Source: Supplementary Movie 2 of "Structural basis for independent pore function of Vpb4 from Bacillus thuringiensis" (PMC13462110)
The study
The authors examine Vpb4Aa2, a protein from the bacterium Bacillus thuringiensis related to the binding components of two-part toxins such as anthrax toxin. They study its structure and test what it does to artificial lipid membranes.

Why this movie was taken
It is a raw recording from the calcium flux experiments. No cells are present. A droplet containing trypsin-activated Vpb4Aa2 (470 nM), KCl, EDTA and the calcium-sensitive dye Fluo-8 touches a calcium-containing agarose hydrogel on a coverslip in lipid-oil, giving a flat DPhPC lipid bilayer. Fluo-8 is on the droplet side and becomes brighter when it binds calcium; calcium is supplied from the hydrogel side. The bilayer is viewed by TIRF microscopy (473 nm laser, 60x lens, EMCCD camera). Single greyscale panel, white is brighter fluorescence. Scale bar 10 µm. The paper gives a 30 ms frame time and a 30 s measurement for the matching figure; no clock is printed, and whether the file plays at that timing is unsure.

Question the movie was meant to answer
Does calcium cross the bilayer in the presence of Vpb4Aa2, and if so, where, and how does the signal behave over time?

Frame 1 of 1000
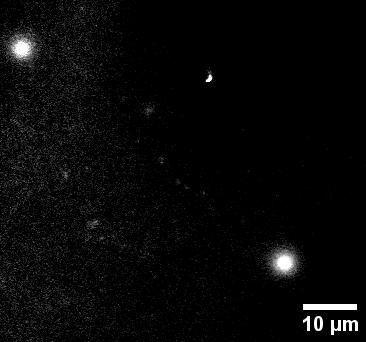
Vpb4Aa2 appears already to be letting calcium through this cell-free DPhPC bilayer at two separate places. The membrane separates calcium in the hydrogel from a droplet holding the activated protein, Fluo-8 and EDTA, and an intact lipid bilayer is nearly impermeable to calcium. In related toxins such as anthrax protective antigen, proteolytic cleavage lets subunits assemble into a ring that inserts a β-barrel pore; whether Vpb4Aa2 opens a comparable path is the question here. Calcium entering the droplet would bind Fluo-8 at the pore mouth, while EDTA captures the ions that diffuse away, keeping each signal local.

Two sites fit this picture, each with a bright centre fading smoothly over several micrometres. A pore is only nanometres wide, so that width would reflect the spread of calcium and calcium-bound dye, and one site could hold one pore or a cluster. Fainter patches could be weaker flux, out-of-focus dye or protein aggregates. The small, sharp-edged crescent lacks a diffusion halo and is more probably an aggregate or debris. The haze along one side may be background dye or uneven illumination. Most of the membrane shows no focal signal, arguing against general leakage. One frame cannot establish ongoing flux; persistence or flickering will be informative.

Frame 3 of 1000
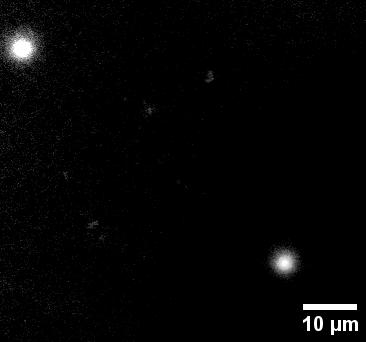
Both sites stay bright in the same places, which fits calcium still entering the droplet there. If each frame is 30 ms, about 60 ms have passed. Calcium-bound Fluo-8 should spread over a few micrometres in tens of milliseconds, while EDTA competes for the calcium, so a one-off puff would probably have faded by now. Something must be resupplying the signal, most simply flow through an open path. A pore in a fluid bilayer would be expected to drift, but this interval is too short to tell.

The upper site's bright zone widens, from about 1.9 to 2.4 µm in radius, while the lower site loses most of its saturated centre and roughly a quarter of its signal. A change in the laser would not push them in opposite directions, so flux may be changing separately at each, though one step cannot exclude noise. The diffuse haze falls sharply on one side while a fainter background appears in a far corner; bleaching would not brighten any region, so changed illumination or video encoding is likelier, and neither means calcium leakage. The crescent has dimmed sharply in place, so my earlier aggregate-or-debris reading is less certain: bleaching or a brief local signal is also possible.

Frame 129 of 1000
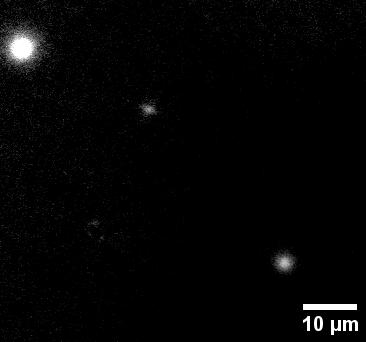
Calcium entry is fluctuating at all three sites on different schedules, as expected if separate conducting paths in the bilayer gate or change conductance. Fluo-8 signal at the lower site falls to a small remnant around frames 31–41, recovers to high flux by 75–91, then settles at an intermediate level. The third site, only a faint patch before, is lost in the background at 19–27, strengthens while the lower site is dim, briefly saturates at 79 when the lower site is also strong, vanishes at 89 and returns to an intermediate level. Bleaching cannot explain recovery, and a laser or focus change should affect all the sites together.

The strongest site stays saturated at its centre, but its halo and core shrink to about half between frames 93 and 117 and widen again by 121, so its flux fluctuates too. Each site probably contains a Vpb4Aa2 pore or cluster, although unstable lipid defects could also flicker; a protein-free control would help separate these. If frames are 30 ms apart, nearly 4 s have passed without visible drift, so the sites are probably anchored, perhaps by large assemblies or contact with the agarose. The crescent also dims and briefly returns in place, so simple bleaching no longer explains it.

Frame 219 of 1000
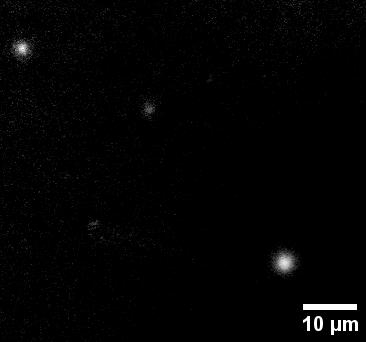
The strongest calcium path first passes its highest flux so far, then mostly shuts. Its Fluo-8 halo widens from about frame 149 to 205, narrows, and then, between 217 and 219, collapses to a small, largely unsaturated spot. At 30 ms per frame, that loss of about three quarters of the signal takes at most 60 ms, so EDTA, diffusion and dye unbinding clear the halo at least that fast.

The lower site disappears briefly at 163 and again, almost continuously, at 203–209, then recovers to its strong levels by 219. Complete loss and return in the same place suggests that a Vpb4Aa2 assembly stays in the bilayer and closes, and that few pores conduct there, or several close together. The third site peaks at 159, 171 and 191, fades by 203, is lost at 209 and weakly returns from 217. These two sites are quiet together while the strongest one remains wide open, which argues against bleaching, focus drift or a laser dip; one shared silence need not mean coupling. Intermediate levels could be subconductance states, changing numbers of open pores, or flicker averaged within a frame, and flickering lipid defects remain possible.

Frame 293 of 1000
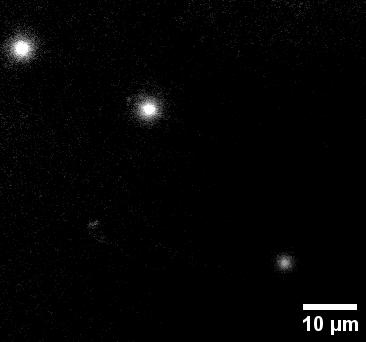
The strongest calcium path reopens in place after a bout of flickering, and the third site, until now usually the weakest, reaches a high-flux state. At the strongest site, Fluo-8 rebounds by frame 221, falls again at 227 and 241, and stays saturated from about 253. Its earlier dimming was therefore reversible, not loss of the pore or dye exhaustion.

The third site vanishes at 223, rises by 231, falls almost to background at 239 and jumps to a strong signal by 241. It then holds intermediate levels and steps up to saturation between 287 and 289, each jump taking at most about 60 ms at 30 ms per frame. The lower site also disappears at 223 but is strong again by 227, reaches its highest flux since the start at 271, and dims by 293. The third site's last jump precedes that dimming, yet both had risen together before, so independent gating is still the simpler reading.

Such quick steps fit Vpb4Aa2 pores changing state or clustered pores opening in different numbers; lipid defects remain possible. A faint streak comes and goes beside a dim arc-shaped patch, tens of micrometres from the crescent. It has no focal centre, and its origin is unclear.

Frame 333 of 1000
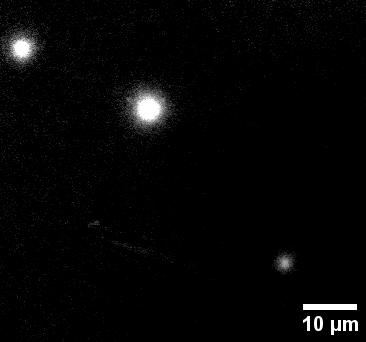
Calcium entry dips at two neighbouring paths within a few tenths of a second, but not in step, and then recovers at both. The middle site and the outer one, farthest from the lower site, weaken together at frame 305. The middle site rebounds by 307 while the outer keeps falling, to a small spot of Fluo-8 signal at 311. The middle then reaches its own minimum at 315–317, when the outer is already saturated again. Their deepest dips are therefore about 0.15 s apart at 30 ms per frame.

The lower site fluctuates at intermediate levels, so a laser-wide dip is unlikely. The staggered minima also count against one membrane or focus disturbance acting on both neighbours, and chance overlap of separate gating is the simpler reading.

Recovery is not equal. The middle site climbs in jumps from 321 to end at more than twice its starting signal, with a broad halo, while the outer returns to roughly its earlier brightness. The middle site's gain therefore needs extra local calcium flux, probably through several clustered Vpb4Aa2 pores, or one assembly spending more time open or moving to higher conductance. A widening lipid defect remains possible. All three sites hold their positions, which still favours anchoring.

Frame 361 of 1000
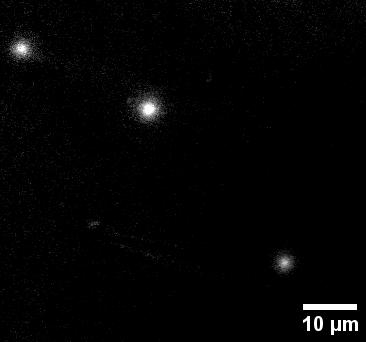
The two neighbouring calcium paths first part company and then fall together, so their coupling remains unproven. At frames 339–341 flux at the outer site, farthest from the lower site, has dropped: its Fluo-8 spot shrinks while the middle site keeps a broad, saturated signal. A disturbance covering both would not produce that, so the outer site can evidently close on its own. It is back by 343, within about 0.1 s at 30 ms per frame, and dips again briefly at 345.

Between frames 359 and 361, about 0.06 s, the outer and middle sites both lose about half their signal and contract to smaller bright cores. The lower site also weakens, by roughly a third, though within its usual fluctuation. Defocus should blur the spots rather than tighten them, and the faint background features do not dim, so reduced calcium entry fits better, with EDTA and diffusion clearing the halos. This shared fall could be chance between frequently switching Vpb4Aa2 pores or a brief membrane change. Neither site shuts completely, consistent with partial closure, some pores in a cluster staying open, or closure for part of the exposure.

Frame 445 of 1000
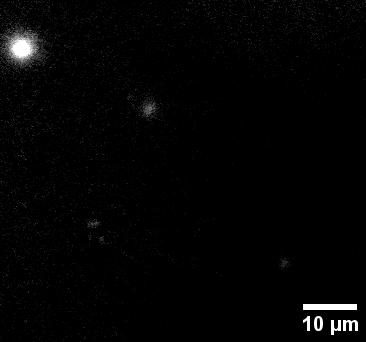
The three calcium paths end in different states: the outer site is strongly open, the middle site is mostly shut and the lower site is nearly silent. Flux at the lower site declines from about frame 379 and its Fluo-8 signal is then a faint remnant from about 395 to 445, roughly 1.5 s at 30 ms each. That looks like a long-lived low-conductance state, or successive closure of pores in a cluster.

The outer and middle sites fall together between 415 and 417. The outer then shuts almost completely at 419 and is saturated again by 421, so a near-total closure and reopening take about 0.1 s. The middle stays at an intermediate level for longer, regains a saturated core by 425–429, drops at 431, recovers and is weak again at 445. A passing local disturbance could trigger the shared fall but does not explain this split, so each Vpb4Aa2 assembly probably sets its own recovery. The outer site's return also argues against general bleaching, dye depletion or exhausted calcium, though flickering lipid defects remain possible.

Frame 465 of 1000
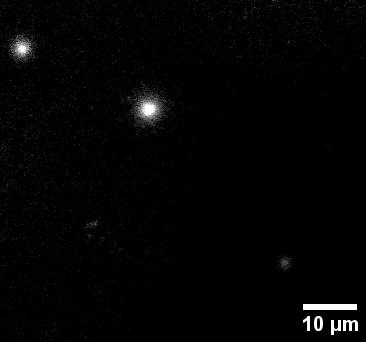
The middle calcium path reopens while the outer one partly closes, so the two swap rank within 20 frames (about 0.6 s at 30 ms each). The middle site's Fluo-8 signal jumps from a faint remnant to an intermediate level within three frames (about 90 ms), wavers there, then reaches a saturated core with a wide halo at the end. Its earlier decline was therefore reversible, and a quick step followed by a further rise fits Vpb4Aa2 pores opening in turn, or one assembly passing through a subconductance state.

The outer site loses flux just as quickly at first, partly recovers around frames 458–462, then drops again. These opposed changes, after earlier shared falls, show no fixed relation between the sites, which further favours separate gating. Competition for calcium is unlikely, because nanoscale pores about 26 µm apart should barely deplete the hydrogel. The lower site only flickers weakly, still mostly closed. Flickering lipid defects remain possible.

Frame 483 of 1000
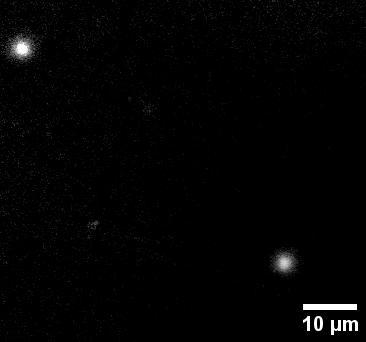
The middle calcium path now switches between high flux and almost none. Its saturated Fluo-8 signal drops to a small spot by frame 468, returns to saturation by 474, eases slightly, then nearly vanishes between 480 and 483. At 30 ms per frame, that last fall takes at most about 90 ms. EDTA, diffusion and dye unbinding must therefore clear the halo at least that fast, so earlier changes over half a second probably reflect slower changes in the path itself.

Near-complete loss in one step is easier to explain by one dominant Vpb4Aa2 assembly closing, or pores closing together, than by many pores gating independently. That weakens my picture of a cluster whose pores open in turn, though a resealing lipid defect could do the same.

The lower site leaves its long quiet state, reaching intermediate flux by 468 and largely holding it, so its silence was reversible. The outer site dips at 477–480, then strengthens as the middle shuts, which again fits separate gating.

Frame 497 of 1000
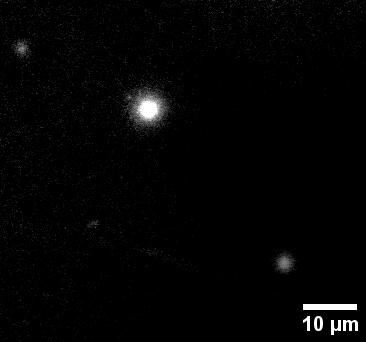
The middle calcium path shuts completely, as far as Fluo-8 can show, then reopens to high flux in the same place. Its remnant is lost in the background at frames 488 and 492, yet a saturated core and halo are back by 495 and wider at 497. At 30 ms per frame, most of that rise takes at most 90 ms. A Vpb4Aa2 assembly that stays in the bilayer while closed explains this well. A fully resealed lipid defect would need something to make it reopen at the same point, which makes it less likely but not excluded.

The outer site holds its saturated core through the middle's closure, then collapses to a faint spot between 495 and 497, tightening the clearance limit to about 60 ms. It falls just after the middle reopens, repeating their earlier opposition, but its steadiness beforehand argues against strict coupling. The lower site nearly closes at 488 and returns to a slightly weaker intermediate level by 492, on its own schedule.

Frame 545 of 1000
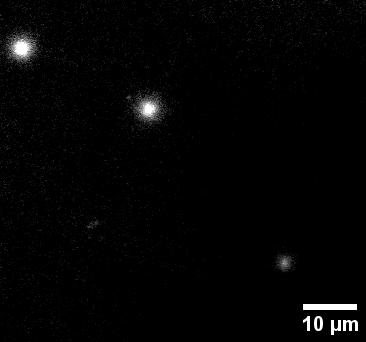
The outer calcium path reopens and the middle one stays open, so for about half a second (frames 513–529, at 30 ms each) both pass strong flux together. Fluo-8 at the outer site rises from a faint spot to a saturated core by frame 503 and, after small wavering, stays mostly strong to 529. The middle site meanwhile keeps a saturated core and broad halo. Their recent opposition was therefore not a rule that one must close for the other to open, which supports separate gating.

The outer path then weakens from 531, falls to a small spot at 535, and flickers at low to intermediate flux until it is saturated again at 545, just as the middle loses part of its core and halo. The lower path is at intermediate flux around 509–521, nearly shuts at 523 and is back by 525, while the other two barely change. The middle site shows none of its earlier near-complete closures, even with frames compared about 60 ms apart. The Vpb4Aa2 assembly there may alternate between a flickering mode and a steadier open one, or several clustered pores may be sharing the flux.

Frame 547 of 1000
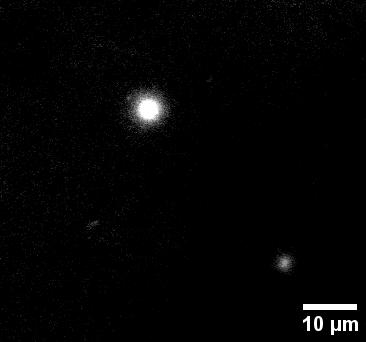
The outer calcium path shuts completely, as far as Fluo-8 can show, while the middle one jumps to high flux. In two frames (about 60 ms at 30 ms each), the outer site goes from a saturated core with a halo to no signal above background, the first time it has been seen to vanish. EDTA, diffusion and dye unbinding must therefore clear even a strong signal within that time. Loss in one step fits a single dominant Vpb4Aa2 assembly closing, or tightly clustered pores closing together; leaving the membrane or a lipid defect resealing would look the same until the site reopens or stays dark.

The middle site's core and halo widen sharply over the same interval, so its flux had only partly dropped at 545. The lower site barely changes, ruling out a laser or focus shift across the field. The outer and middle paths again move oppositely, but their recent joint opening still makes chance timing more likely than coupling.

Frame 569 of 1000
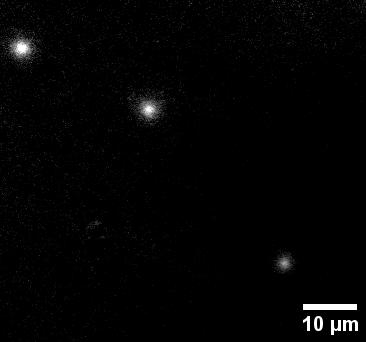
The outer calcium path reopens in place after a complete closure, so its disappearance was not permanent loss from the membrane. Its Fluo-8 signal is absent from frame 547 to 559 (about 0.4 s at 30 ms each), faint at 561, strong at 563, nearly lost again at 567 and back with a saturated core by 569. A Vpb4Aa2 assembly that stays in the bilayer while closed explains this most simply, though a lipid defect reopening at a weak spot is not excluded.

The return is a flicker rather than a staircase, and it can climb or drop within about 60 ms, as fast as the closure. Single anthrax, C2 and iota toxin pores are known to flicker between open and fully closed without any change in voltage (PMC5127133), faster than these exposures, so partial brightness here could be one flickering pore averaged over a frame as well as clustered pores or subconductance states.

The middle path loses flux over about 0.65 s, with a plateau around 555–561, far slower than dye clearance, so its conductance itself is falling. Its decline starts before the outer path reopens, so that reopening cannot have triggered it. The lower path fluctuates mildly, arguing against a field-wide optical cause.

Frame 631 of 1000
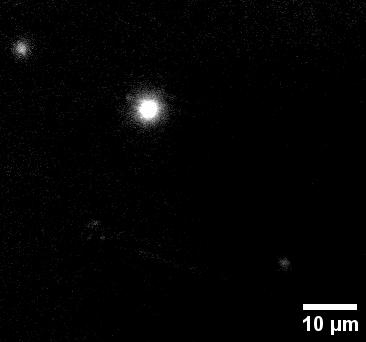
The outer calcium path flickers between high and low flux, while the middle path climbs to the strongest entry of this interval. At the outer site, Fluo-8 is strong around frames 589–599, 607–613 and 625–629, but nearly lost at 581–583 and fully lost, as far as it can show, at 619. The open stretches last roughly 0.15–0.35 s (at 30 ms per frame) and are irregular. The vanishing at 619 and partial return by 621 show that this Vpb4Aa2 assembly can shut completely and begin reopening within about 0.1 s.

The middle path is saturated through much of the interval, dips at 573 and 599, eases around 605–611, then gains a larger core and wider halo by 631. It is high with the outer path at 589 and 625–629 but opposes it at 581 and 619, again fitting separate gating. The lower path drops to a remnant at 585, recovers by 601, almost vanishes at 619 and 629 and stays weak.

At 619 the outer and lower paths are both dark while the middle stays saturated, so no field-wide optical loss is involved. The surrounding membrane stays dark, with no sign of general leakage. Flickering lipid defects remain possible.

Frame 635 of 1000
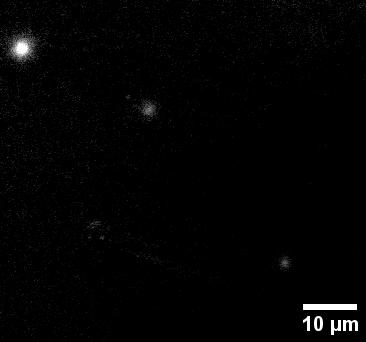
The middle calcium path loses most of its flux within a single frame, while the outer path opens up. From 631 to 632 (about 30 ms), Fluo-8 at the middle site falls from a broad saturated core to a much smaller peak, and it is only a weak spot by 635. EDTA, diffusion and dye unbinding must therefore clear much of a strong halo in about 30 ms. The intermediate signal at 632 could be a partly closed Vpb4Aa2 assembly, or dye still clearing after a closure partway through the exposure.

The outer path climbs in stages to a saturated core. Both paths change within the same frame, but calcium would need a few tenths of a second to diffuse the 26 µm between them, so spreading ions cannot link them. Chance or a fast membrane disturbance remains possible. The lower path stays a remnant.

A faint speck about 4 µm from the middle site becomes distinct as that halo shrinks; it could be a weak separate path or an aggregate.

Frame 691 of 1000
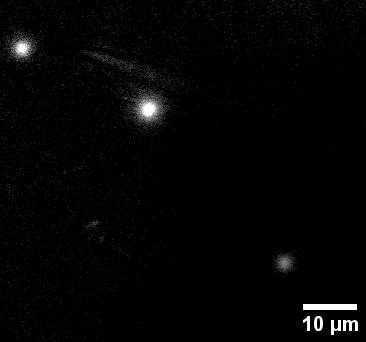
The lower calcium path shuts completely, as far as Fluo-8 can show, more than once, and reopens in place each time. Its signal is absent at frames 645–647, 653 and 665, with faint returns between, and is intermediate from about 675 to 691. The outer path is bright at 653 and 665, so a field-wide optical loss cannot explain those gaps. Repeated return to the same spot fits a Vpb4Aa2 assembly that stays in the bilayer while closed, though a defect reopening at a weak spot remains possible.

The outer path almost shuts at 641 and 647, recovering within about 60 ms (at 30 ms per frame), and is otherwise mostly open. The middle path weakens, is almost lost at 661, flickers to 667, then holds an intermediate level from about 669 to 683 (roughly 0.4 s) before reaching a saturated core with a wide halo by 691. Such a plateau suggests a subconductance state, clustered pores opening in turn, or fast flicker averaged within each frame.

A new streak passes several micrometres from the middle site, roughly parallel to the one beside the dim arc-shaped patch. It does not start at a path, so it is more probably scattered light or a passing structure than a calcium plume.

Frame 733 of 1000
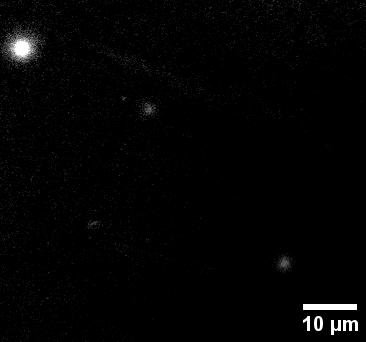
The outer calcium path has settled into a steadier open state, while the middle path swings between high and low flux. The outer site dips at frame 695, then from 699 its Fluo-8 core stays bright and nearly saturated to 733 (about 1 s at 30 ms per frame), varying mainly in width, where it earlier flickered deeply. A Vpb4Aa2 assembly shifting between gating modes, or more clustered pores staying open, would explain this, though closures shorter than about 60 ms could be missed.

The middle site falls by 697, recovers to saturation by 703–709, dips at 713, regains that high flux at 719, then fluctuates between low and high levels before dropping, within about 60 ms, to a weak spot at 733. The lower site fluctuates at low to intermediate flux. It is high when the middle dips at 713, but both are fairly low at 697 and 733, so gating still looks separate.

The speck beside the middle site reappears without a diffusion halo and slightly farther off than before, about 5 µm. A halo-free object that moves while the paths stay put is more likely an aggregate than a pore. The nearby streak fades over the interval while the middle path repeatedly returns to high flux, which argues against a plume from it.

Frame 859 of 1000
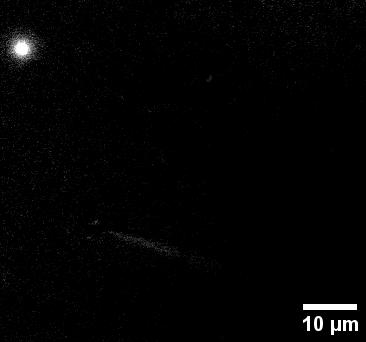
Calcium entry becomes concentrated at the outer path as the middle and lower ones fall away. The middle path vanishes first, at frames 755–761 (about 0.2 s at 30 ms each), then returns to intermediate or high flux at 763–791. The lower path meanwhile fluctuates, and its Fluo-8 signal goes from weak to nothing between 769 and 771, at most 60 ms. It is then absent to 859, about 2.6 s, its longest silence. A Vpb4Aa2 assembly in a long-lived closed state would explain it, but inactivation, loss from the membrane or a resealed lipid defect would look the same unless it returns; very weak flux would also be lost in that dark part of the field.

From 793 the middle path is mostly silent, with brief faint returns at 797, 819 and 831, so it can still conduct. The outer path nearly shuts at 743, weakens at 773–779, 791 and 857, and is saturated otherwise, so the calcium gradient and working dye remain, and the other closures are local.

The streak beside the dim arc-shaped patch strengthens while the middle and lower paths are silent, so they are not feeding it. The crescent from the start of the recording reappears in place, still without a halo, and is probably an aggregate or debris.

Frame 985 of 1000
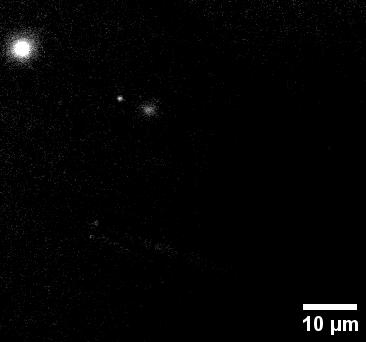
Calcium entry stays concentrated at the outer path, while the middle path reopens, shuts and reopens in place. Fluo-8 at the middle site is absent at frame 859 and flickers at faint to intermediate levels from 865 to 911, with one strong burst at 895. It then disappears completely from 913 to 941, about 0.9 s at 30 ms per frame, its longest unbroken silence. It is back by 945 and flickers at low to intermediate flux to 985, so this closure too was reversible.

The outer path nearly shuts at 875 and is saturated again by 877, so even in its steady state it can close almost fully for less than about 0.1 s. Its halo is widest at 943, when the middle has barely begun to return, which fits separate gating. The lower path has been dark for about 6.4 s, so permanent loss, inactivation or defect resealing now competes more seriously with a long closed state of Vpb4Aa2.

The compact speck, now almost 6 µm from the middle site, brightens by 913 and persists while the middle is silent. It has drifted by well over a micrometre since it was first distinct, whereas the paths have not moved. It also lacks a halo, which favours a fluorescent aggregate over a calcium path, although a very weak pore is not excluded.

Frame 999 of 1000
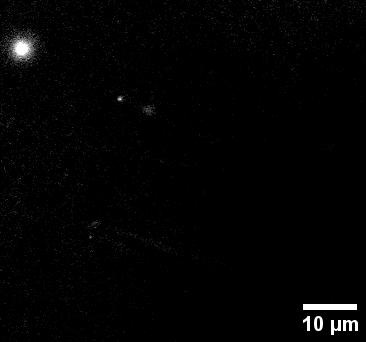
The recording ends with the outer calcium path still open, the middle one flickering at low flux and the lower one silent. Over about 0.4 s (at 30 ms per frame), Fluo-8 at the middle site fades to a faint remnant by frame 989, recovers partly by 997 and weakens again by 999, never regaining a saturated core. That fits a Vpb4Aa2 assembly visiting low-conductance states, or flickering faster than each exposure can resolve. The outer path keeps a saturated centre, but its core and halo shrink to about half between 989 and 995 and have partly recovered by 999, so its flux is still fluctuating.

The compact speck stays nearly constant and halo-free while the middle site fluctuates, further favouring an aggregate. The lower path has shown no signal for about 6.8 s, and the movie ends without showing whether it could reopen.

Overall, calcium crosses at a few fixed sites with fluctuating flux and no visible general leakage. That supports gated Vpb4Aa2 pores, but this recording alone cannot exclude lipid defects or count the pores at each site.

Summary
An intact DPhPC bilayer holds back calcium, so each local Fluo-8 signal probably marks a path carrying calcium from the hydrogel into the droplet. EDTA and diffusion keep the signal local. Activated Vpb4Aa2 probably forms these paths: the paper's structural movie shows it as a seven-fold ring with a long barrel, as in related toxins.

If frames are 30 ms apart, the movie lasts about 30 s. The outer and lower paths conduct from the start. The middle path is at first faint and intermittent and reaches sustained high flux by 9 s. All three then fluctuate in place, sometimes together and sometimes oppositely, but up to 23 s their rapid changes show no significant correlation, which favours separate gating. The middle path first vanishes and returns within 1 s, the lower at about 5–7 s, and the outer at 16.4–17 s. The lower path shows no signal after about 23.1 s. At the end the outer path remains open and the middle flickers weakly.

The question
The movie answers partly. Focal calcium entry is well supported at three fixed sites, with no visible general leakage. The authors' caption calls them three individual pores. Frames 1, 333, 497, 619 and 999 show the changing activity. Frames 203–219 (lower), 487–497 (middle) and 545–569 (outer) show disappearance and return in place, so the signal is intermittent and reversible. The outer path stays bright late, arguing against general bleaching or an exhausted calcium gradient.

The movie does not show that Vpb4Aa2 causes the entry. It has no protein-free or unactivated control, the protein is unlabelled, and the paths already conduct at the start, so insertion is not seen. Saturated cores hide peak flux, the darkest background is clipped so weak flux could be missed, and the timing is uncertain.

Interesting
The three paths move by less than about 0.1 µm in 30 s, although a free pore in a fluid bilayer should drift, and a halo-free speck nearby moves about 1.5 µm in the last third. Large assemblies or agarose contact may anchor the paths. In the same kind of bilayer, the mitochondrial TOM complex stops moving and passes less calcium, apparently when it catches on the agarose, and can vanish and reappear at one spot (PMC9114391). Immobility is clear; its cause here is a guess. Labelled protein could be tracked, with and without hydrogel contact.

Flux can collapse within one or two frames (545–547, 631–633) and return as fast (419–421, 493–495, 875–877), so opening is not consistently slower than closing. Pores of anthrax, C2 and iota toxins flicker spontaneously between open and fully closed (PMC5127133). One such pore averaged over each exposure could give the intermediate levels, as could clustered pores or subconductance states. Unsaturated, faster imaging with simultaneous current recording would test it.

The paths seem to change mode. The outer is steadily open for about 6.5 s, flickers, most deeply around 17–20 s, and from about 24 s is steady again apart from brief dips (frames 857 and 875); the lower goes silent. This could be modal gating, inactivation or loss of pores. The shift is moderately certain, its mechanism unknown. Longer recordings at controlled voltage, with labelled protein and protein-free controls, could separate these.

